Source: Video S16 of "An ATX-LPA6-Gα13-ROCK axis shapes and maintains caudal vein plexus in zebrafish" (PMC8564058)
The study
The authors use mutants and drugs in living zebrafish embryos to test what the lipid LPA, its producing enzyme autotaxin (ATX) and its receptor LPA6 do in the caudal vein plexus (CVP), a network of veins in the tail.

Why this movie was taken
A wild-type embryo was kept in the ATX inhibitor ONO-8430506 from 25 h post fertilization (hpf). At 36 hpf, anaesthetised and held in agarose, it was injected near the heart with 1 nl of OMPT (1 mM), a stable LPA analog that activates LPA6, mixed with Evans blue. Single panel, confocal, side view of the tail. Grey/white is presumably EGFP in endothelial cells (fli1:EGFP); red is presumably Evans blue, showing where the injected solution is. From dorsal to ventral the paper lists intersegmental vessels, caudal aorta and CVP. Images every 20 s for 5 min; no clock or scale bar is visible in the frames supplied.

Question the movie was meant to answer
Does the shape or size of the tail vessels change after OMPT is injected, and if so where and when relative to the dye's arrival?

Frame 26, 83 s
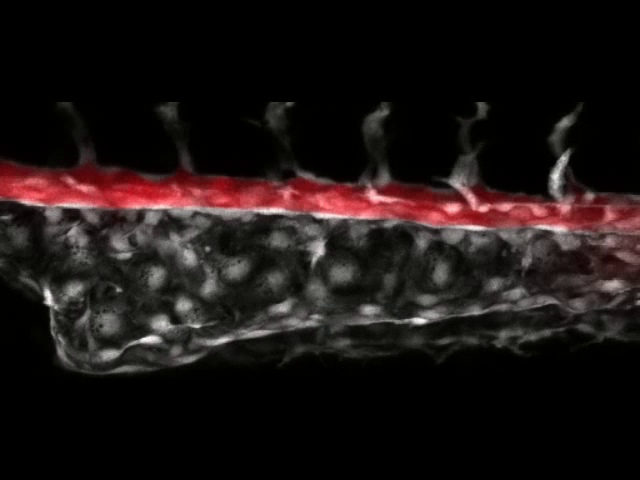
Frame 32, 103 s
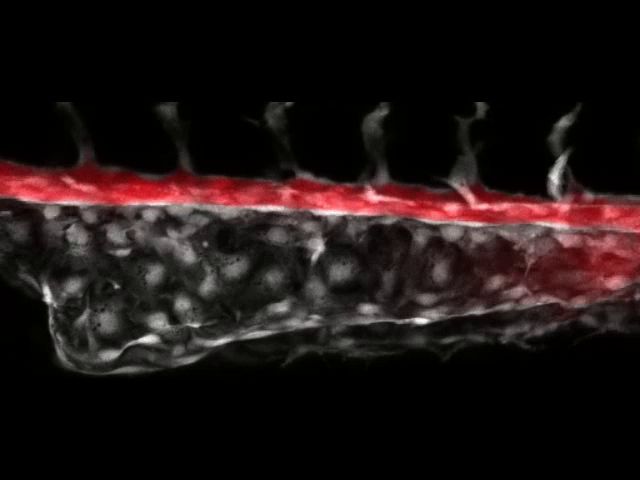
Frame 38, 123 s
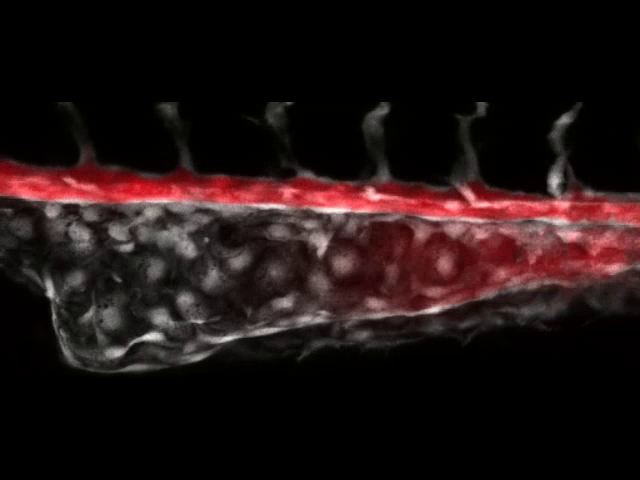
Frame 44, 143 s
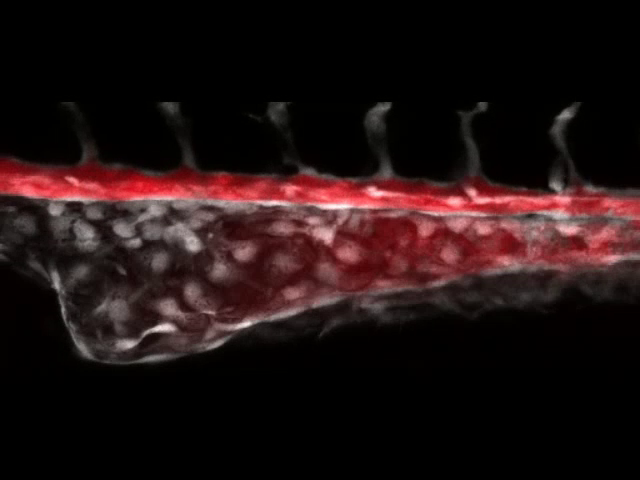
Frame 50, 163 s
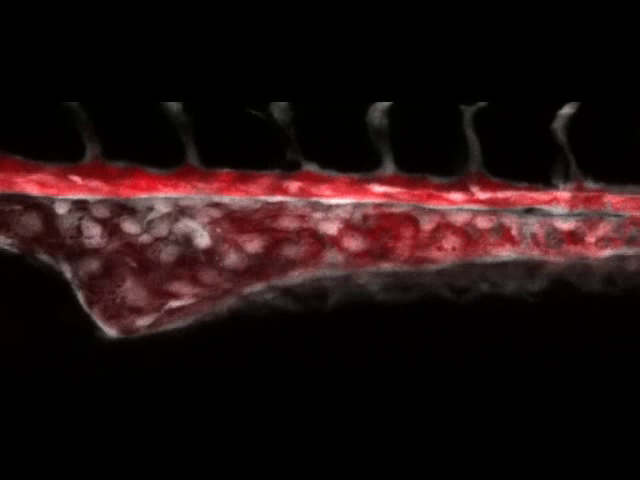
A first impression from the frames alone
A venous narrowing wave runs tail to head behind the dye front and does not reverse. Seen: Evans blue enters the tailward CVP by 83 s. The wall there slopes inward at 103 s and is clearly narrowed at 123 s. Mid-plexus follows at 143 s and the headward pocket at 163-183 s. The early segment has nearly stopped while the pocket shortens fastest. Calibre stays low while dye first rises (263 s) and then falls (283 s). Inference: each segment starts its own contraction within roughly 0-40 s of OMPT arrival, probably through LPA6-Rho actomyosin. The alternative is that only the tailward segment is triggered and a mechanical or calcium signal then spreads through junctions at about the speed of blood flow. The movie cannot separate these, because dye and wave travel the same way. That the veins lack classical muscle cover at this age is background knowledge and makes endothelial self-contraction plausible.

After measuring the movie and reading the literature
Fish tail veins tighten following an injected lipid
In zebrafish embryos whose tail veins had swollen into a sac, an injected LPA-like lipid made the sac collapse over a few minutes in roughly the order that the marker dye arrived, an effect the source paper already reports and links to the receptor LPA6 and the enzyme ROCK.

What cannot be settled comes first. No movie starts the ligand and the contraction in different places, and none has a force or calcium reporter. Whether each vein segment responds on its own is therefore untested, and two measurements speak against strict local triggering.

After eleven hours of autotaxin inhibition the tail vein plexus of this embryo is one swollen sac. When blood carrying the LPA analog OMPT and a dye reaches it, the sac collapses. The first reader described a wave, tail first, that stays.

The wave is there. The movie has only 16 separate images. With the sac's height measured against its moving dorsal border, dye half-arrival runs from time point 5.3 at the tail to 9.2 at the headward edge, and half-narrowing from 7.2 to about 9.5. Narrowing lags dye at 7 of 8 positions, on average by about 24 s. Height falls to 0.41-0.69 of its peak and barely recovers. At the scale of the whole sac the same order appears in 3 of 3 OMPT movies with inhibitor pretreatment.

Three parts of the description are too broad. Persistence holds in 2 of 3 movies; mmc20 re-expands by 6-24% of its fall. Strict tail-to-head order fails in mmc18, where dye enters mid-plexus and everything from there to the tail narrows nearly together, before the headward sac. Within that region narrowing hardly tracks dye (r=0.44). And at the headward edge of the main movie, 4 of 20 neighbouring columns start narrowing 12-32 s before dye is detectable; this happens in 0 of 28 columns of mmc20 and 1 of 27 of mmc18.

The most likely account is still that arriving OMPT sets most of the timing, with some mechanical emptying or spread. The single vehicle embryo moves slightly outward after dye. The single lpar6 double mutant moves 2-5 pixels inward where its sibling moves 38-99. The paper shows dependence of the endpoint on LPA6 and ROCK in 3-4 embryos per group. That endothelial cells themselves generate the force is an inference.

The finding is essentially the paper's. Its text says that the plexus shrinks as soon as OMPT reaches it, and Figure 6B shows this embryo narrowing from the tail. The controls the first reader asked for are Figures 6A, D and H. Only the delay by position and the partial recovery are unmeasured there. The nearest other paper opened concerns endothelial narrowing over days. The added value is small.

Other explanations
1. Passive emptying or mechanical coupling: contracting neighbours or falling inflow change pressure and pull or drain later segments (about 18% as the main cause of timing; likely contributor). FOR: early movement at the headward edge of the main movie; sac swells first; the pocket falls most and fastest. AGAINST: lag is positive in 28/28 and 27/27 columns of mmc20 and mmc18. LPA6 and ROCK dependence does not decide, since both would also block the starting contraction.
2. Trigger where ligand enters, then calcium or junctional spread (about 12%; may coexist). FOR: slopes below 1 in 3/3 movies; near-synchrony of x=400-610 in mmc18; headward lead in the main movie. AGAINST: lag nearly constant over the measured part of mmc20 (1.8-2.7 tp). No reporter, and wave and ligand start together in 3/3 movies, so not excluded.
3. Drift, refocus or embryo movement (about 3%). The border shifts 24-34 px, but height still falls to 0.41-0.69 after subtracting it.
4. Injection volume or Evans blue (about 2%): the vehicle embryo does not collapse, though it also swells slightly, so the initial swelling is probably the injection.

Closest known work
Nearest is the source itself, PMC8564058 (opened): same embryo, constriction, receptor and ROCK tests. What is left as new is only measurement: delay by position, slopes below 1, and partial re-expansion in one movie. 
PMC12848307 (opened, passages): intersegmental vessels narrow over 2-4 days by circumferential endothelial actomyosin, also in pdgfrb mutants with fewer pericytes; supports endothelial-intrinsic narrowing, but is far slower and not ligand-triggered in the passages read. 
PMC11241118 (abstract only): LPA constricts mouse aortic rings via thromboxane. 
PMC10952239, PMC3531288 (abstracts only): endothelial calcium waves, relevant to rival 2. 
Kano et al. 2019 (cited in the source, not opened): LPA raises mouse blood pressure via LPA6/ROCK.

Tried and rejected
My first draft said that order follows ligand entry as a settled point and put local triggering at 80%; the extra test found leads at the headward edge and weak tracking (r=0.44) between entry and tail in mmc18, so it was narrowed. The slope of 0.85 for mmc18 in a check used only x up to 400; all 8 columns give 0.69. A second wall tracker jumped to inner cells and was rejected. The first fails tailward in the main movie, so kymographs were read by hand there. mmc20 beyond x=440 was left out of the slope because the trace jumps there. In mmc19 x=20 is unreliable. Half-narrowing times for mmc16 and mmc19 are not meaningful because the falls are small. Uncorrected wall position was rejected as calibre in a check because of drift; checks (mmc18 order, wall shifts) use it. In mmc18 dye is already present at the first frame near entry. mmc21 (Rockout) was not opened because of the five-movie limit; Fig. 6H was used.

